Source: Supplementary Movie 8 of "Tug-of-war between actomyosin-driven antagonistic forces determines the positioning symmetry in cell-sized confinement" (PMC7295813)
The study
The authors enclose cytoplasmic extract from Xenopus laevis eggs (metaphase, actin intact) in water-in-oil droplets surrounded by a lipid monolayer, and ask how actin and myosin organise in this confined space and how they affect the position of internal structures. Nocodazole is added to remove microtubules. Droplets are held between PDMS-coated glass slides.

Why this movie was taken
It is one of a set of drug treatments testing which molecular activities the actin dynamics depend on. This droplet contains 10 µM phalloidin, which inhibits actin depolymerization. Left panel: TMR-LifeAct fluorescence (shown in yellow), which labels actin filaments, not monomers. Right panel: bright field of the same droplet. Actin polymerization was started at 0 s by warming from ice temperature to 20 °C. The printed clock (min:s) runs from 0:00 to 30:00; the Methods give one image every 3 s, but only about half of the file's 601 frames are distinct. Chamber height 100 µm; scale bars 100 µm. No untreated droplet is shown for comparison.

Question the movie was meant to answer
How does the actin network in the droplet behave over time when actin depolymerization is inhibited?

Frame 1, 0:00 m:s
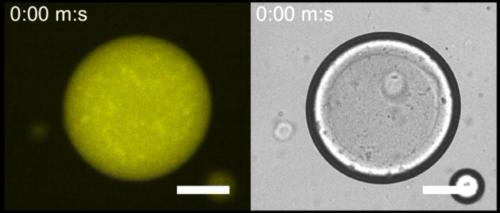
This droplet is a cell-sized parcel of egg cytoplasm, about 280 µm across and flattened in a 100 µm chamber, bounded by a lipid monolayer. The extract supplies actin, its nucleators and disassembly factors, myosin II, ATP, and organelles. With microtubules removed by nocodazole, actomyosin is the main candidate for moving its contents. In other Xenopus extracts, myosin pulls crosslinked filaments into contracting networks, while disassembly returns monomers for new assembly, so that contraction can be sustained or repeated. Phalloidin binds along filaments and blocks subunit loss. The test is whether the network can still contract and renew itself when actin is trapped as filament; one possibility is that it contracts once and cannot rebuild.

At the start of warming, the actin has no large-scale organisation. LifeAct signal fills the droplet with only faint mottling, and there is no dense cortex, central aggregate or cleared zone; the dimmer rim probably reflects the thinner curved edge. The mottling may be early filament patches, but unbound probe also fluoresces, so even signal alone does not prove a filament network. In bright field, granular material is spread through the cytoplasm and a rounded inclusion sits off-centre, which gives a landmark for later movement.

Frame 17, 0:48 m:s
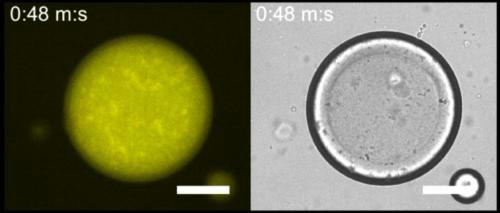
Actin has begun to shorten as a connected network, although it has not yet pulled clear of the lipid boundary. The LifeAct mottling sharpens into patches and short streaks that keep their arrangement. They hold still for about the first 25 s, then close in on the droplet's centre, slowly and with gathering speed, so the pattern is about 6% smaller by 0:48. The outermost few micrometres of the droplet are just starting to dim, but there is no cleared zone or dense cortex.

Assembly and bundling on warming, with phalloidin holding new filaments against disassembly, would build such a network, and myosin II is probably what shortens it. The gradual start suggests that connections and tension build up together rather than switching on at one moment.

Most granules in bright field shift little, so only limited force reaches the rest of the cytoplasm. The rounded inclusion now appears as a compact bright body beside a grey disc, which suggests a change in depth or focus, possibly of two overlapping objects, so it is a less reliable landmark than I suggested.

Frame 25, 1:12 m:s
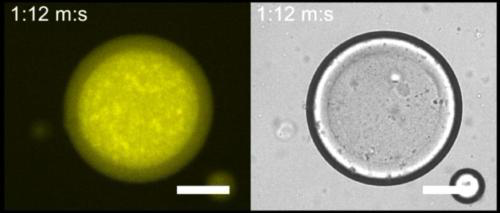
The actin network is now contracting fast as a whole and pulls away from the lipid boundary. Its edge retreats steadily at about 0.65 µm/s on every side, from the rim of the droplet near 0:48 to leave a clear margin about 28 µm wide by 1:12, when the network is about 227 µm across. The LifeAct patches keep their arrangement and draw together by about 11% in the same 24 s, which favours a connected, shrinking network over a wave of disassembly at the edge. It also strengthens the reading of the mottling as filaments.

Myosin II is probably pulling on filaments long and crosslinked enough to transmit force across the droplet, with the edge giving way because it is weakly anchored. Phalloidin clearly does not prevent this first contraction. The rim's remaining signal could be unbound probe or sparse filaments.

Dark granules near one side move inward by around 10 µm, while the bright body and grey disc barely move, so the network carries only some contents so far.

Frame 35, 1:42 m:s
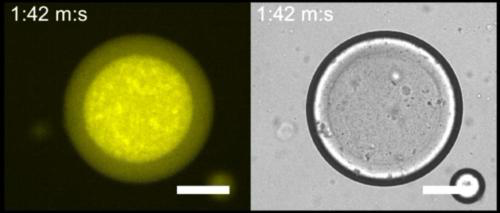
The actin network is still contracting as one piece, but it is slowing. It shrinks from about 227 to 206 µm across while the droplet keeps its size, widening the rim to nearly 40 µm. Its edge covers about 10 µm in 30 s, roughly half the earlier 0.65 µm/s, with smaller steps toward the end.

The LifeAct patches keep their arrangement and draw closer together by about 10%, the same fraction as the outline, and outer ones move farther than inner ones. That points to fairly uniform shortening throughout a crosslinked gel, probably by myosin II, with cytosol squeezed out through its pores. The gel also brightens as its filaments become concentrated. Rising density and viscous drag could explain the slowing; stabilised filaments may add resistance, but this movie alone cannot show that.

No patches or inward flow appear in the rim, so there is no visible sign of a replacement network yet. One dark granule near the gel's edge moves inward by about 12 µm, much like the edge itself, while others remain at the droplet boundary and the ring-like disc hardly shifts, so transport is still selective.

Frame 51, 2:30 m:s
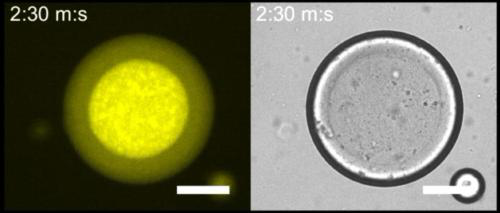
A second, sparse actin network has already started at the droplet boundary while the first gel is still compacting. A faint ring of LifeAct signal lies near the boundary at about 2:00 and travels inward through the rim, its crest some 25 µm from the boundary by 2:30, moving at about 0.5 µm/s on all sides. This is probably actin newly assembled near the lipid layer and drawn inward by myosin, though filaments left in the rim could also gather. In untreated extract droplets, centripetal actin waves likewise arise near the boundary (PMC13639344), so phalloidin has not stopped the first renewal.

The first gel shrinks from about 206 to 188 µm across, its edge advancing about 9 µm in 48 s, a little over half its previous speed. It moves in without pausing or springing back, so it probably still carries myosin tension while its rising density resists further compaction. It stays round and centred, which suggests balanced pulling. Its LifeAct patches stand out less, perhaps because gaps fill with filaments, though near-saturated signal would also flatten contrast.

Dark granules near the gel's edge move inward by about as much as the edge, while the cluster at the droplet boundary stays outside.

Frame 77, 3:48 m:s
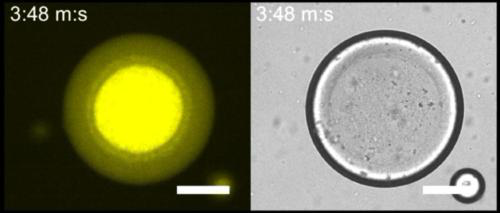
The second, sparse actin network sweeps across the rim as a closing ring and reaches the neighbourhood of the compact gel. Its crest moves from about 119 to 97 µm from the droplet's centre, at some 0.3 µm/s, and by 3:48 it forms a grainy LifeAct collar roughly 20 µm wide around the gel. Its texture and inward travel argue against simple blur from the bright core. It slows as it closes in, as the first gel did.

So one contraction has not exhausted the system, which weakens the idea that it contracts once and cannot rebuild. The collar is probably new filaments from monomer that had not yet polymerized, or from incomplete phalloidin block; filaments left behind by the first gel could also gather this way. Its faintness fits a limited supply.

The first gel still shrinks, from about 188 to 167 µm, its edge moving at roughly 0.13 µm/s, slower than before and less than half the speed of the ring; its saturated signal now hides internal structure. The granule cluster at the droplet boundary loosens and spreads slightly inward after the ring has passed, and dark granules at the gel's edge move in by about 9 µm.

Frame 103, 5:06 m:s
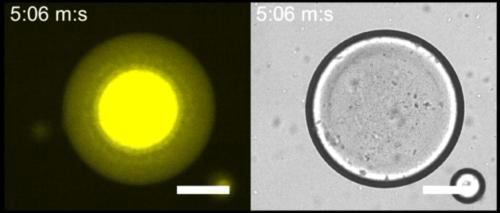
A third round of actin assembly and contraction is now under way behind the second. The second network's collar narrows onto the gel by about 4:30, and a fainter LifeAct ring follows it inward: its crest is about 119 µm from the droplet's centre at 4:12 and 103 µm by 5:06, moving at roughly 0.3 µm/s. It passes each point about 100 s after the earlier ring and adds less than half as much signal. That regular repeat, on all sides, points to renewed assembly near the boundary, probably from a shrinking pool of monomer, with myosin drawing it inward.

The dense gel still contracts, from about 167 to 152 µm, its edge advancing some 7 µm in 78 s compared with about 10 µm in the previous 78 s. Dark granules beside its edge move inward by a similar distance, and one of them lies just outside the dense gel, so the collar or the gel's fringe can carry cargo. The central dark spot barely shifts, and the cluster near the droplet boundary largely stays put, so this transport does not reach everything.

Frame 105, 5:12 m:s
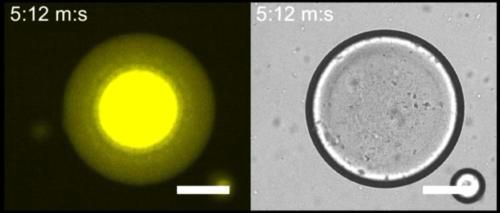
The system does not visibly change over these 6 s, which is what slow, steady contraction predicts. At the previous rate the dense gel's edge would advance only about 0.6 µm, too little to resolve here, and the gel stays about 152 µm across. It shows no sudden collapse, rupture or recoil, so myosin tension and the resistance of the compacted, probably phalloidin-stabilised filaments seem to remain nearly balanced.

The grainy LifeAct haze persists around the gel. As the third network it should travel only about 1.5 µm in this time, less than can be followed between two frames, so its continued presence is consistent with the inward motion already seen but adds nothing to it. The granule cluster beside the droplet boundary keeps its arrangement, as do the granules farther in, so neither network transports material measurably in this interval.

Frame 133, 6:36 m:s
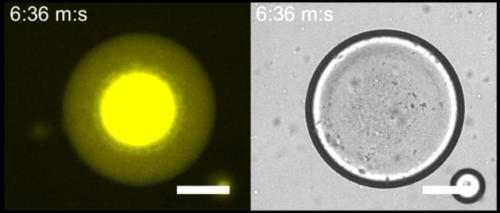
The third actin network closes in on the dense gel, completing a second ring-like wave. Its crest moves inward by about 17 µm, from roughly 101 to 84 µm from the droplet's centre, slowing to about 0.2 µm/s, so the haze that was diffuse at 5:24 is a speckled collar around the gel by 6:12 to 6:36 with a smoother rim outside it. A fixed optical halo would not travel like this. The filaments are probably assembled from remaining monomer and pulled by myosin, though leftovers from earlier rounds could contribute. No equally bright ring follows in the rim, where one would be due if the 100 s repeat continued.

The dense gel shrinks from about 151 to 144 µm, its edge advancing only 3 to 4 µm in 84 s, half the earlier distance. Compaction is stalling, as expected if packed filaments, probably phalloidin-stabilised, resist further squeezing; actin added at its edge by the collars could also mask part of the retreat. A dark granule just outside the gel moves inward by about 6 µm, more than the gel's edge, which fits transport by the collar, while the cluster at the droplet boundary stays put.

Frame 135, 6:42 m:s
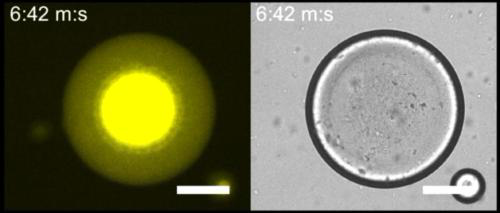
The actin system does not visibly change over these 6 s. At its recent rate the dense gel's edge would advance less than 0.4 µm, a fraction of a pixel, and the gel stays about 144 µm across, round and nearly centred, with no recoil or rupture. Any myosin-driven shortening is therefore too slow to see here, which fits a compacted gel close to its limit.

The speckled LifeAct collar persists at about the same width. It would move only about 1 µm in this time, so the lack of visible travel does not mean that the third network has stopped.

The granule cluster beside the droplet boundary and the larger granules farther in keep their arrangement. Some of the finest granules change in appearance without a shared direction, probably through thermal jiggling or slight changes in depth, so actomyosin moves no cargo measurably in this interval.

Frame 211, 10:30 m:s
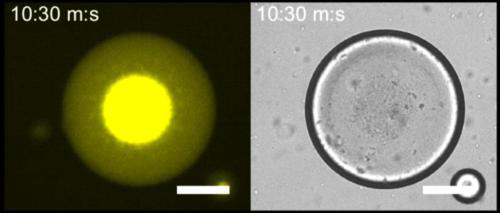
The third sparse network has compacted onto the dense gel, and the regular droplet-wide rings give way to weak, scattered inward flow. The speckled LifeAct collar is thinner by 7:24 and little more than a fringe by 8:00. No comparable ring follows, but faint LifeAct speckles spread through the rim, most noticeably by 10:30, and those around the gel drift inward at about 0.13 µm/s. Sparse filaments, probably assembled from remaining monomer, are therefore still being pulled, without the synchrony that made a ring.

The gel shrinks from about 144 to 134 µm, its edge advancing about 5 µm in 228 s, roughly half the previous speed. Packed filaments, probably held by phalloidin, apparently resist further squeezing by myosin.

Fine granules now form a denser central patch roughly matching the gel, so the network probably traps and concentrates small organelles. A dark granule within the gel moves about 12 µm farther in. Another, just outside its edge, advances until about 8:00 and then stops while the gel's edge keeps retreating, so it seems to have lost its link to the network as the collar faded. The cluster at the droplet boundary barely moves.

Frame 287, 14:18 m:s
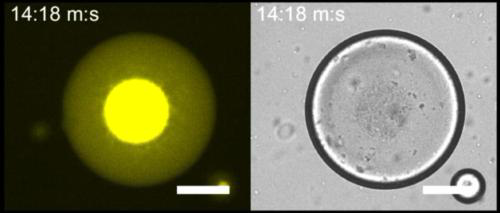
A further, very weak round of actin gathers and moves inward, so renewal has not ended. Short LifeAct wisps fringe the gel from about 11:12 to 12:24. From about 12:30 a faint ring, only about 1% brighter than its surroundings, closes in on every side: its crest is about 112 µm from the droplet's centre at 12:30, 96 µm at 13:24 and 88 µm at 13:54, about 0.3 µm/s, with one sector lagging by up to a minute. Few filaments seem to take part, as expected if most actin is held in the gel by phalloidin, and the rim is losing the synchrony of the first two rings.

The gel is close to its compaction limit. It shrinks only from about 134 to 126 µm across, its edge advancing about 4 µm in 228 s, without recoil. It also drifts, from about 4 to 6 µm off the droplet's centre, so the forces or drag around it are no longer quite balanced.

One dark granule clump leaves the droplet boundary and drifts inward by roughly 14 µm, while most others barely move. The sparse filaments may be dragging it, although sinking along the curved boundary would look similar.

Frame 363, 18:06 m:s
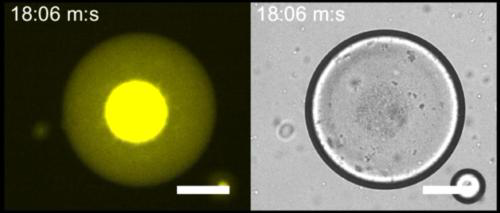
The dense gel has almost stopped contracting, but sparse actin keeps streaming toward it. Faint LifeAct speckles and wisps around the gel drift inward at about 0.13 µm/s, far faster than the gel's own edge. They arrive from different sides at different times rather than as one ring; on one side a fresh pulse moves in from about 17:00. A little assembly and pulling therefore continues, too weak and too poorly synchronised to make a visible collar, which fits a small pool of free monomer while most actin stays in the gel.

The gel shrinks only from about 126 to 121 µm across, so its edge advances roughly 2 µm in 228 s, in small gradual steps. It neither swells back nor breaks up. Packed filaments, probably locked by phalloidin, would resist both further squeezing and disassembly; fading myosin activity or falling ATP could also slow the gel, but the continuing inflow argues that motors are not wholly spent. The gel creeps to about 7 µm off the droplet's centre.

The fine-granule patch looks slightly more compact, as expected for organelles held in the gel. The larger granules outside it and the boundary clusters hold their positions, so the sparse flow carries little.

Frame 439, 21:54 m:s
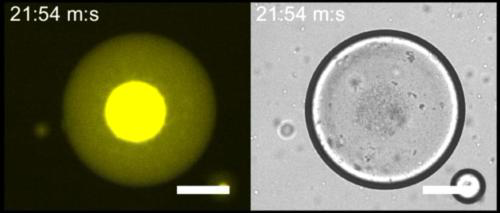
The dense actin gel is now almost static, while sparse actin still flows into its surroundings in weak local pulses. Faint LifeAct wisps move inward at about 0.13 µm/s, reaching the zone around the gel at different times on different sides between about 18:00 and 21:12. On the sides where pulses are clearest, they return after roughly four minutes. Assembly and pulling therefore still repeat, but slowly, locally and with little actin, as expected if phalloidin leaves little free monomer.

The gel shrinks only from about 121 to 118 µm across, so its edge advances 1 to 2 µm in 228 s. It stays compact, without swelling, fragmenting or dissolving, which fits phalloidin holding its filaments against disassembly while their density resists the remaining myosin tension. Fading motor activity or ATP could still contribute.

The gel now sits about 8 µm from the droplet's centre, after a slow drift that has nearly stopped, so it makes no rapid move toward the boundary. Granules inside and outside it hold their arrangement, so the sparse flow carries no measurable cargo.

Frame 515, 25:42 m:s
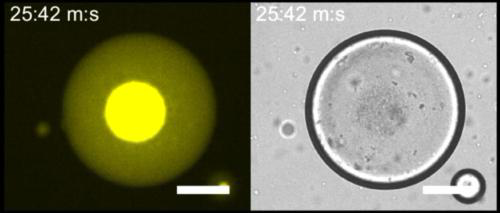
The dense actin gel has effectively stopped contracting, but the actin around it has not stopped moving. The gel stays about 117 to 118 µm across, with any further shrinkage over these 228 s at or below about 1 µm, roughly one pixel. It does not swell, break up or dissolve, so the compacted filaments persist, as expected if phalloidin blocks their disassembly. The LifeAct signal is saturated, so slow turnover or remaining myosin tension inside the gel would be invisible.

The rim looks nearly even and forms no collar. Very faint LifeAct speckles around the gel nonetheless drift inward at about 0.12 µm/s, in pulses that arrive from different sides between about 22:40 and 25:30 and are mostly weaker than before. Some sparse filaments are therefore still being assembled or gathered and pulled, so neither motors nor monomer are fully exhausted. Unbound probe could account for most of the remaining rim signal.

The gel keeps its slightly off-centre position, and the fine-granule patch and larger granules hold their arrangement, so actomyosin is neither repositioning the gel nor carrying cargo measurably.

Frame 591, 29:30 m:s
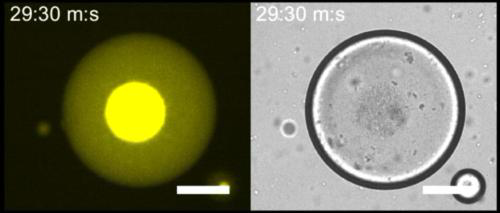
The last sparse actin flow is fading, while the dense gel shows no clear change over these 228 s. The gel stays about 117 µm across, and it neither swells, breaks up nor dissolves. It keeps its position about 8 µm off the droplet's centre. Faint LifeAct speckles beside it still creep inward at about 0.06 to 0.08 µm/s, half the earlier speed and near the noise, without forming a collar. The fine-granule patch and larger granules stay in place, so no cargo transport is measurable.

Over the half hour, this droplet made one strong, droplet-wide contraction, followed by two much weaker rings of sparse actin about 100 s apart, and then only faint, increasingly unsynchronised inflow around an arrested gel. The likely explanation is that phalloidin locks most actin into the compacted gel, so little monomer returns to rebuild a network for myosin to pull. That fits a dependence of sustained waves on disassembly, but falling ATP or fading myosin could contribute to the late decline. An untreated droplet followed for the same time would help separate these.

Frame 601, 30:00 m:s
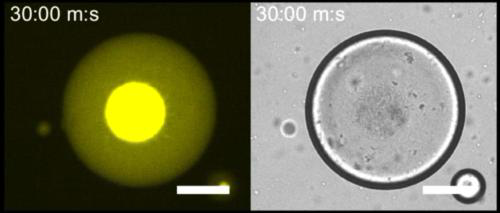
The actin gel does not visibly change over these last 30 s. It stays about 116 to 117 µm across and about 8 µm off the droplet's centre, without recoil, swelling or breakup, so the compacted state still holds at the end of the half hour. Phalloidin-locked filaments would explain that persistence, though the saturated LifeAct signal would hide any slow turnover inside.

A few faint LifeAct wisps lie just outside the gel at 30:00, close to the noise. At the slow inward speed seen in the preceding minutes they would move only about 2 µm in this time, so their apparent stillness does not show that the sparse flow has ended. The arrest is secure only for large-scale contraction, not for all assembly. The fine-granule patch and the granules near the droplet boundary keep their arrangement, so whatever actomyosin activity remains moves no cargo measurably.

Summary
Warmed egg extract assembles actin filaments, and myosin II probably pulls on them once they are crosslinked into a continuous network. LifeAct patches sharpen and begin closing in from about 0:25 to 0:30. From about 0:48 the network retreats from the lipid boundary on all sides at up to 0.65 µm/s. It shrinks to about 227 µm across at 1:12, 188 µm at 2:30 and 144 µm at 6:36, slowing as its filaments pack together and probably resist further squeezing. Behind it, two rings of sparse actin travel from the outer rim to the gel: the first starts near the boundary at about 2:00 and forms a collar by 3:48, and the second follows about 100 s later and closes in by 6:36. After about 8:00 only faint inflow remains: a very weak ring near 12:30 to 14:30, then local, unsynchronised pulses that slow toward the end. The gel measures about 121 µm at 18:06 and 116 µm at 30:00, without swelling or breaking up, and drifts about 8 µm off-centre. Fine granules become concentrated in a patch matching the gel, while most larger granules outside it and boundary clusters move little.

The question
With phalloidin present, the actin network contracts strongly once, sends in two much weaker rings, and then persists as a compact, nearly static gel with only faint inflow around it. The movie shows this clearly for one droplet: 0:48 to 2:30 for the main contraction, 2:00 to 6:36 for the two rings, and 18:06 to 30:00 for the arrest of large-scale contraction. The late inflow emerges only by averaging or following faint speckles. An untreated droplet in the study's Supplementary Movie 1, somewhat larger, contracts two to three times faster and sends brighter rings in about every 43 s, which fits slowed and weakened renewal here. Why is only partly answered. Phalloidin probably traps actin in the gel, starving new assembly of monomer, but spent ATP or fading myosin could contribute to the decline. Saturated LifeAct signal would hide turnover inside the gel.

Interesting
First, contraction starts gradually and accelerates across the whole droplet before the edge breaks away. This could reflect growing connectedness and tension rather than a single threshold. The timing is clear; the cause is a guess. Varying crosslinker or nucleator levels should shift the delay.

Second, renewal weakens and loses synchrony rather than simply stopping. The first two rings close in evenly from all sides; later pulses arrive from different sides at different times, returning roughly every four to five minutes where they are clearest. They could draw on a dwindling monomer pool or on incomplete inhibition. I am confident of the two rings and of continued inward drift, less so of the repeat time. Labelled monomer, higher phalloidin doses and unsaturated imaging would test the supply, and blocking myosin would show whether it drives the late movement.

Third, the gel gathers fine granules but leaves many larger ones behind. One dark granule just outside the gel moved in with the network until about 8:00 and then stopped as the second collar faded. Small organelles may be trapped or tethered, while larger bodies may lie above or below the gel. The central enrichment is clear; selection by size is uncertain. Inert beads of several sizes, tracked in three dimensions, would separate trapping, binding and depth.

